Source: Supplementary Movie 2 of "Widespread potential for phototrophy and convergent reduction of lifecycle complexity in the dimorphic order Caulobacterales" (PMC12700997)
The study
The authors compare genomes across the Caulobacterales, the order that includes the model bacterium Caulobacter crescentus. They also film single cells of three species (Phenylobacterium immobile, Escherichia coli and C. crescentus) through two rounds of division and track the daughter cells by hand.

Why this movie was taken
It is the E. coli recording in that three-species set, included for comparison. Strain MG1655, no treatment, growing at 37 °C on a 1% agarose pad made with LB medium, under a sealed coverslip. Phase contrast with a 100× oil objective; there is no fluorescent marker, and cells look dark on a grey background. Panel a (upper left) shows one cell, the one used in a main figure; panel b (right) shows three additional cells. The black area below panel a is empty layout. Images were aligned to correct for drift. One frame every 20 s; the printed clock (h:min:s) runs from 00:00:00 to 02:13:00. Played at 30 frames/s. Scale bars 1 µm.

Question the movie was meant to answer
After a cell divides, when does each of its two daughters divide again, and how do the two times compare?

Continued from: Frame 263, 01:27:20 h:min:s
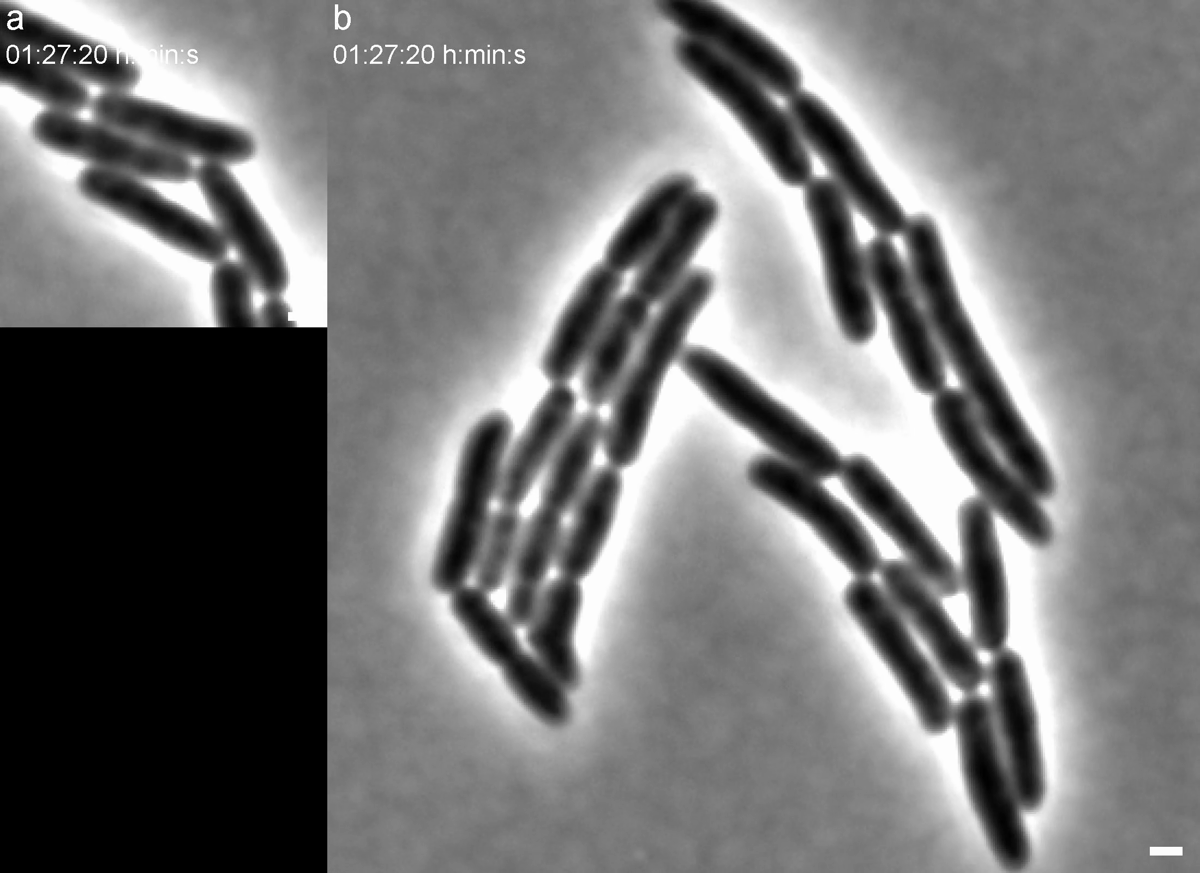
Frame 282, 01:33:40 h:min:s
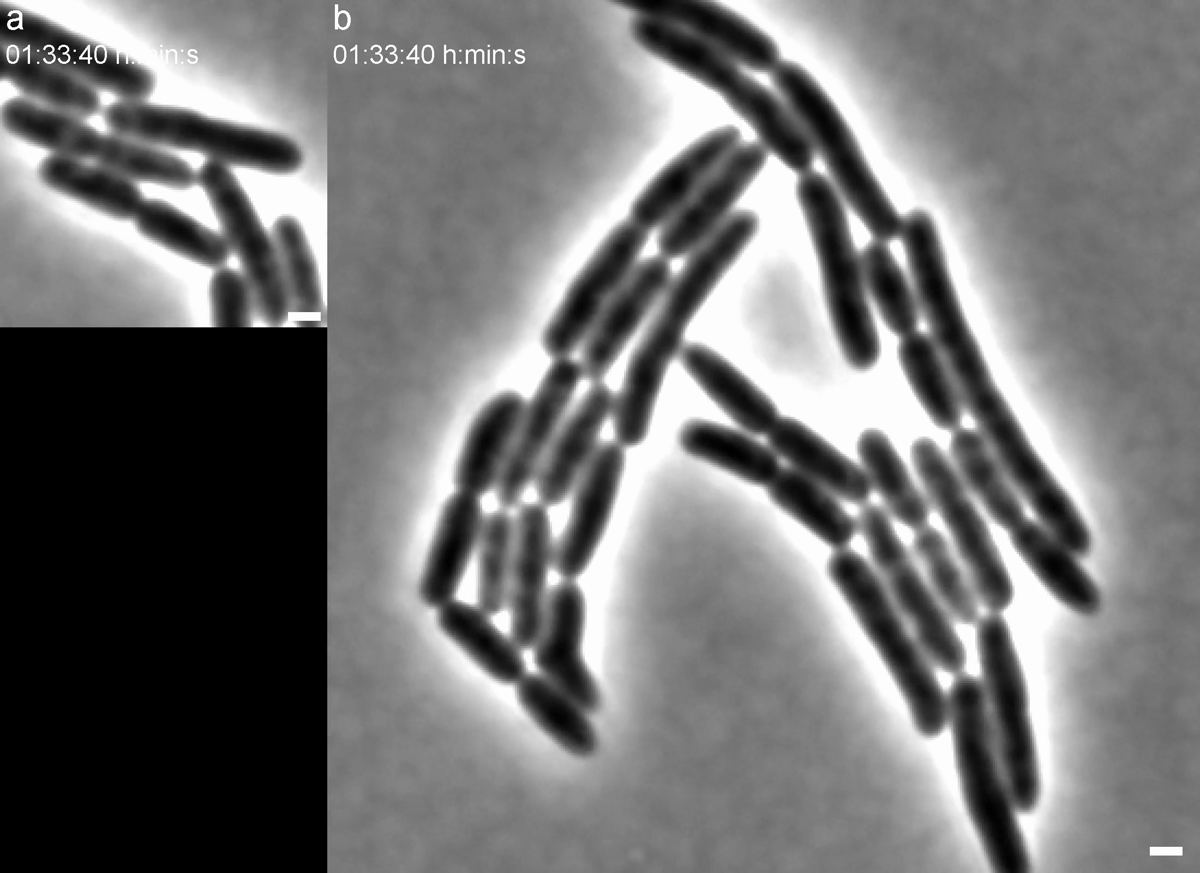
The fourth round has spread into the younger families, so the straggler now lags by a whole generation. Beside that uncleft upper-right cell, two cells lying end to end, probably its sister's daughters, each cleft into two, making four compartments. The straggler lengthens from about 9 to 11.5 µm, at least as fast in proportion as its neighbours, so its wall synthesis is intact and septation is what fails. Incomplete chromosome segregation or an SOS block on FtsZ could explain this, but neither is visible.

In the lower-right family three cells cleft between about 90 and 93 min, only 15-20 min after the third round. Panel a also gains a cleft. In the oldest family, the two small-born daughters that trailed have split, while the larger uncleft cell, now about 8 µm, has not, so small birth size did not put them last.

Elongation also drives one lower-right cell alongside its neighbours and brings the oldest family's tip up to the upper-right family, nearly enclosing a gap.

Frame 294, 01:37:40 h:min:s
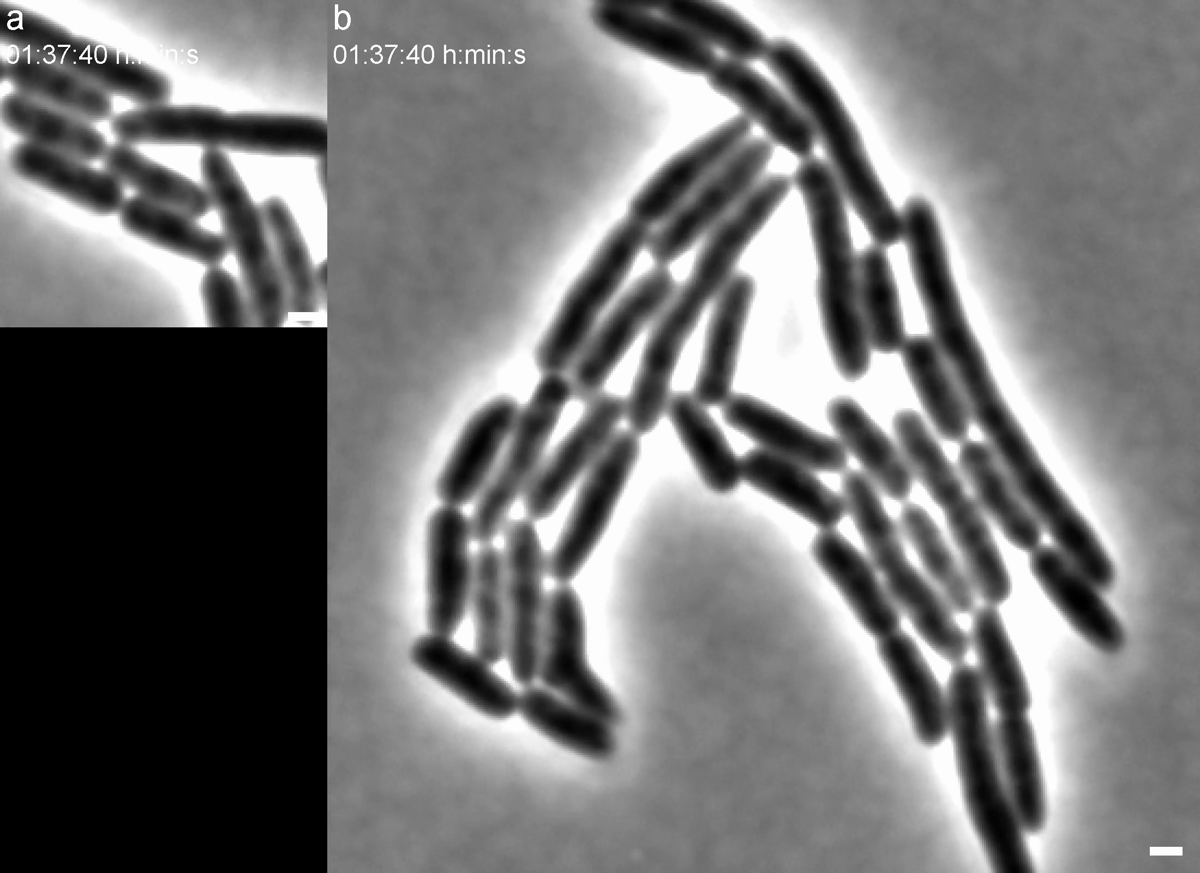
The crowded patch is now testing the lower-right family's newest division sites as growth pushes it against the oldest family. Of its two leading cells, the inner one pivots from about 01:34-01:35 and stands almost upright by 01:37, swinging steadily through roughly 60-70°. The outer one holds until its tip meets the oldest family, then tilts within the last 40 s as its rear pole slips past its sister's. The abrupt slip suggests that axial compression built up and was released at the septum. It supports completed separation, although a thin envelope link could persist in the first pair.

Fourth-round septation also continues: two lower-right cells and one at the upper-right family's far end gain clefts. The straggler still has none, yet it grows from about 11.5 to 13 µm, a doubling time near 21 min, so its septation block persists without slowing elongation. The oldest family's uncleft cell behaves similarly, reaching nearly 9 µm. The surrounded gap keeps narrowing as its bordering cells elongate and shift.

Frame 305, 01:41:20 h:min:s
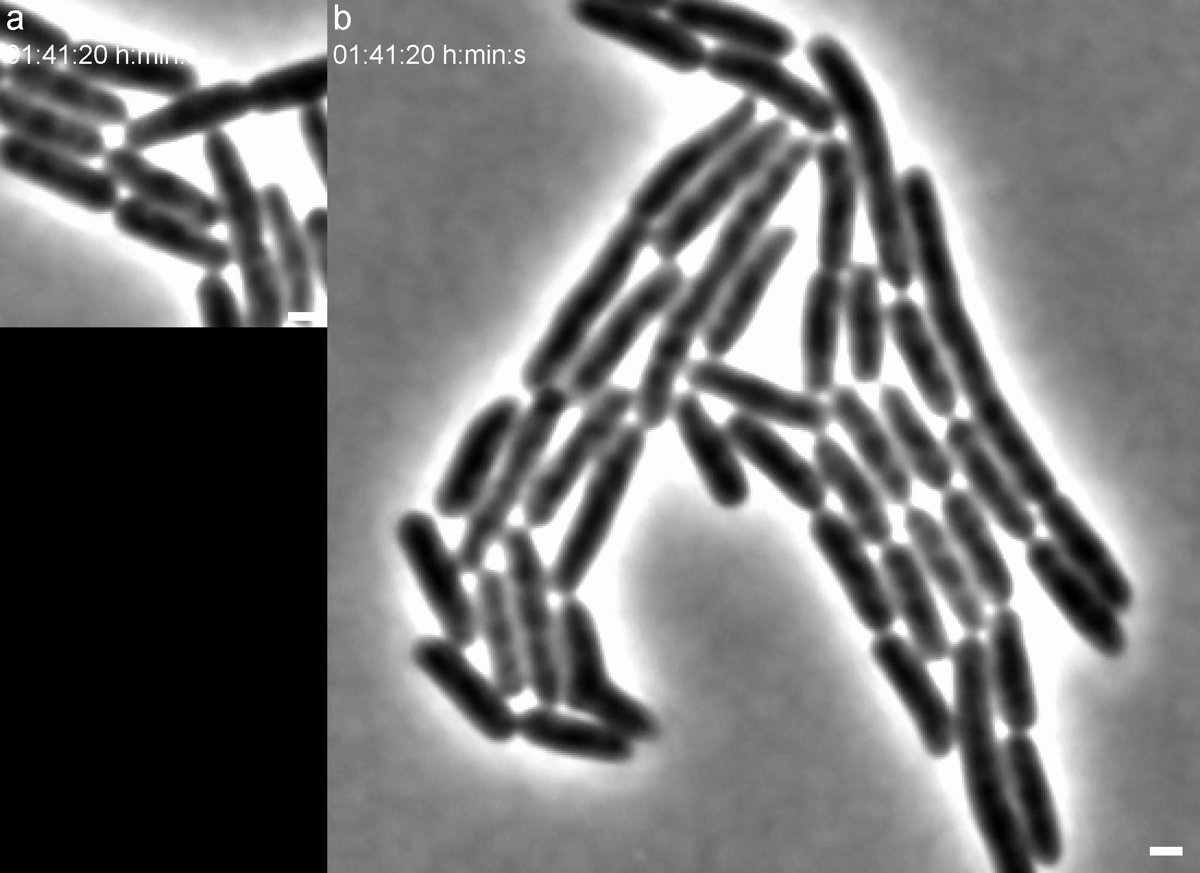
The straggler has at last begun dividing, but away from its middle. At roughly 15 µm, it shows a new cleft cutting off about 4 µm at its outer end, near the quarter position; a shallow waist was visible there from about 01:39-01:40. In other *E. coli* filaments, FtsZ rings form between segregated nucleoids at such sites, so it probably holds several chromosome sets. Its septation was delayed rather than permanently lost; a persistent cell-wide SOS block now looks less likely, though recovery from one is possible.

In the upper-right family, a cell bordering the gap touches the lower-right family by about 01:38, then pinches near its middle by about 01:39 into two compartments. This contact closes the gap between the three lineages.

Growth pressure also keeps exploiting fresh septa. The lower-right family's upright cell swings on and lies flush along the oldest family's still-uncleft cell by about 01:39, well off its sister's axis, supporting complete separation. One outer oldest-family cell kicks outward over about a minute, probably a compressed file buckling at a pole junction. A panel a pair now hinges too.

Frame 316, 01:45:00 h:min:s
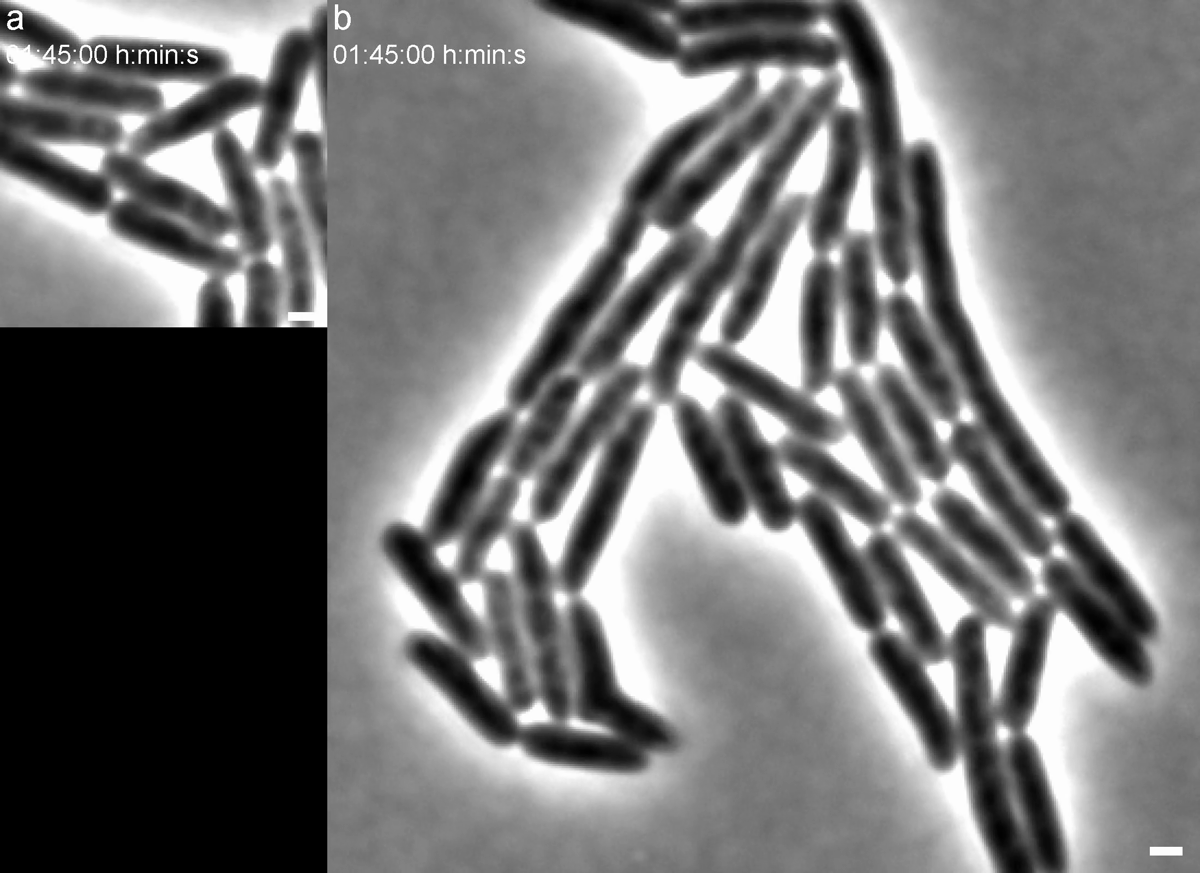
The straggler's off-centre septum is now close to completion, but it has relieved only one end. A bright notch and slight kink set off an outer compartment of about 4.4 µm, while the remaining 12 µm or so shows no clear second cleft. If it holds several chromosome sets, its other potential sites have yet to constrict. Both parts lengthen by roughly 10% in under 4 min. The oldest family's uncleft cell keeps pace, reaching about 11 µm.

Elsewhere division proceeds: an oldest-family cell of about 6 µm becomes two near-equal compartments, and one panel a cell gains a cleft.

Growth pressure also reorganises files. Panel a's hinged pair first bends gradually: one partner tilts by some 35-40° from 01:41:20 to 01:44:00 while its new pole stays against its sister's. Within the next 20 s it turns about 20° further and its pole slides some 2 µm past the sister's tip, suggesting that slow bending stored compression until the septal contact gave way. In panel b, a lower-right-family cell turns about 20° to lie flush with its neighbour, mostly by 01:43:20, and the uppermost cells rotate more gradually into parallel. Sliding and elongation narrow the enclosed gap further.

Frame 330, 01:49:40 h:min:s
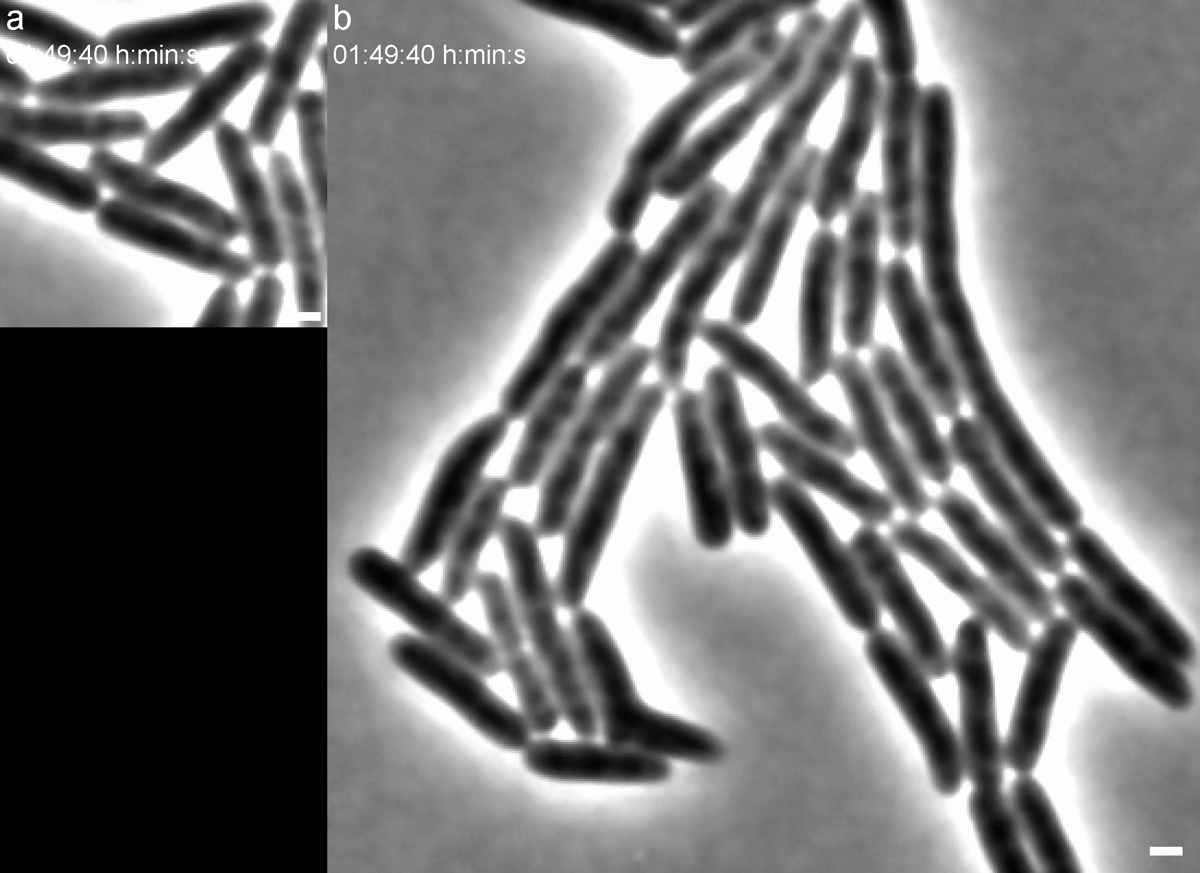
Septation spreads while the straggler again elongates without dividing. Its 12 µm remainder reaches about 14 µm, and the end piece it shed grows to roughly 5 µm. Gains of 15-20% in under 5 min show that both parts kept their growth capacity, but the long part has no clear second cleft. Its other potential sites remain unused, perhaps because chromosomes still occupy them or division proteins favour one site at a time.

The long cell beside it, at least 8 µm, has pinched, releasing a lower compartment of about 5 µm. Cells in both lower arms also gain clefts. On the outer left flank a cleft leaves a short stub against the cell above; its other boundary is unresolved, so a miniature daughter is not established.

Growth pressure turns cells gradually this time. The central pair pivots together by about 12°, the uppermost pair by about 25°, and panel a's diagonal cell steepens by about 15°. Slow torque from lengthening neighbours probably drives this, rather than abrupt release at a septum.

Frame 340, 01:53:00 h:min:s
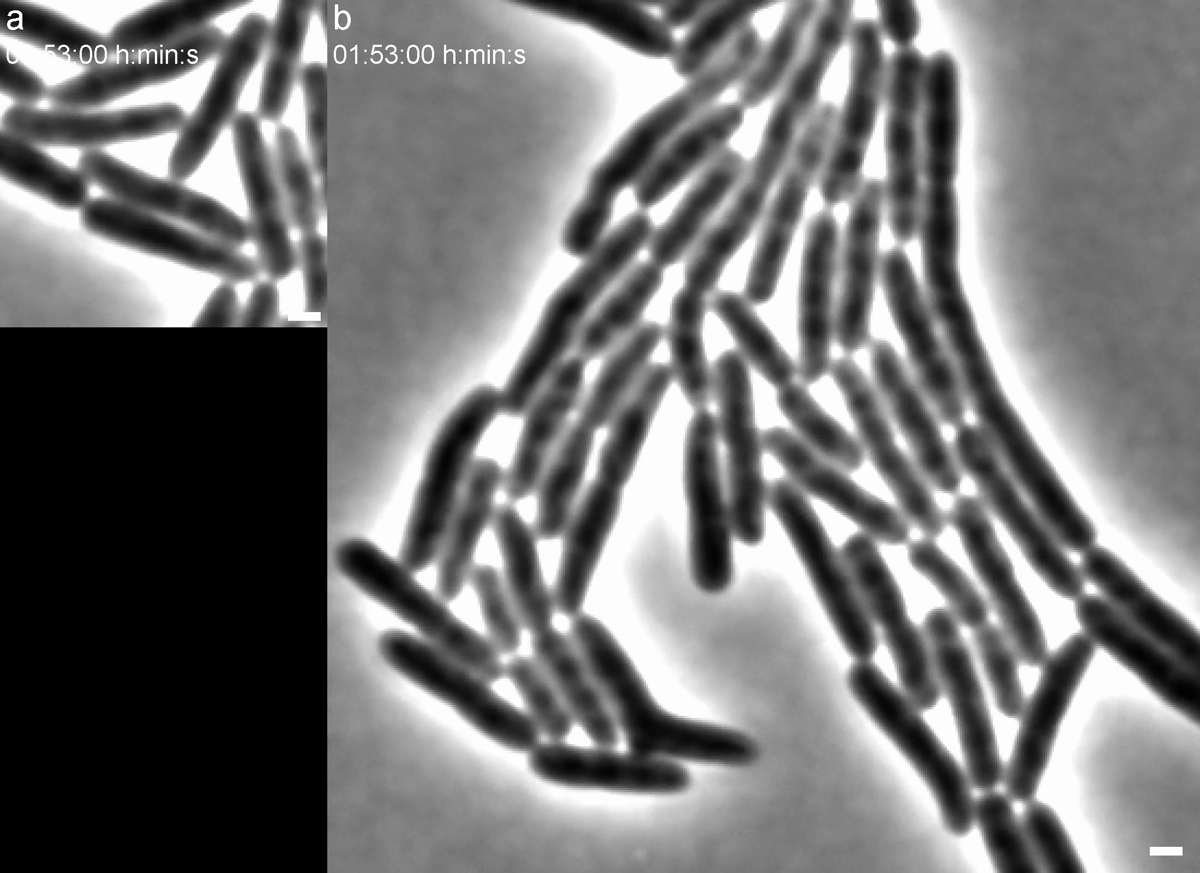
Division has caught up with another long cell. The central one, at least 12 µm and probably the oldest family's late divider, now shows a septum near its lower end that sets off only about 3.3 µm. As in the straggler, this off-centre site suggests a filament with several segregated chromosomes that uses one potential site at a time. The straggler itself, its remainder now about 16 µm, begins a second cut: a waist appears about 4 µm from its other end near 01:52 and is a visible notch by 01:53. In filaments starved of FtsZ, unused division sites likewise stay available and resume once FtsZ returns (PMC5061873).

Shorter cells divide nearer their middles. Two neighbours in the lower left arm, a left-flank cell of about 7 µm and two cells in the central and right files each become two compartments.

One right-file cell bends by about 01:51 and is visibly cleft by 01:52. In the last 40 s its lower compartment and the adjoining cell swing about 15-20° steeper, suggesting that the fresh septum hinged under compression. By contrast, the central pair straightens gradually, and its outer cell extends into the open bay as it elongates.

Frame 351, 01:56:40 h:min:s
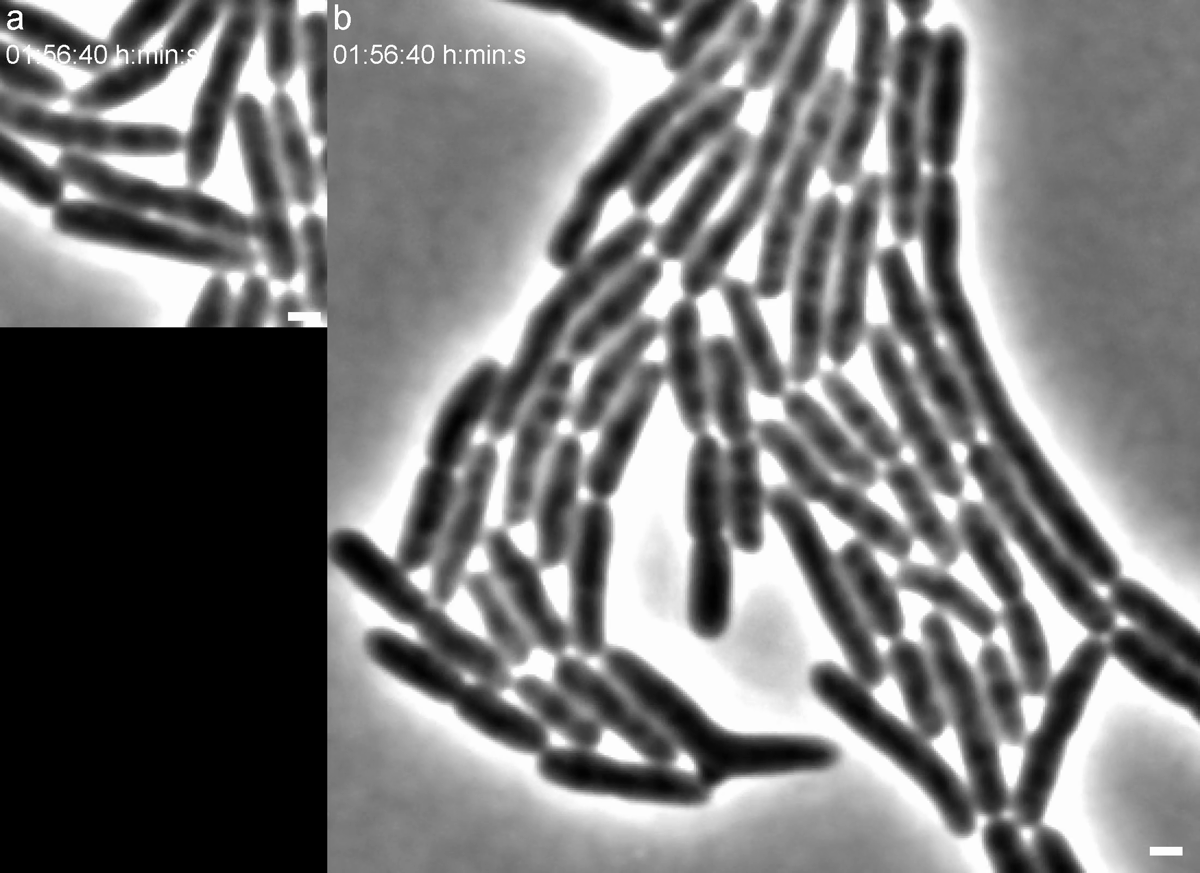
The straggler is now cutting itself at the opposite end as well. The waist that had just formed there has become a deep, bright cleft that sets off roughly 4.4 µm and leaves some 14 µm undivided. This supports several latent division sites used one at a time, probably between segregated chromosomes. The two cuts remove similar, near-normal lengths, so septation is recovering from the poles inward.

Elsewhere another division wave spreads through shorter cells. Both cells of the central pair pinch, as do several in the left arm and flank and at least three in the central and right files, mostly near their middles.

The left arm's inner cell is visibly cleft by about 01:54:40, and its lower compartment then straightens gradually by roughly 20°, suggesting a septum hinging under slow growth pressure.

In the right arm, a cell slips past its upper neighbour and tilts outward by about 10°. As the left arm's leading tip advances some 2.5 µm, the bay's mouth shrinks from about 4 to 2 µm. That tip belongs to the cell that inherited the two-lobed pole: one lobe has grown into a long arm reaching into the bay, the other stays a short stub, and no septum separates them from the trunk. It is therefore probably one Y-shaped, branched cell.

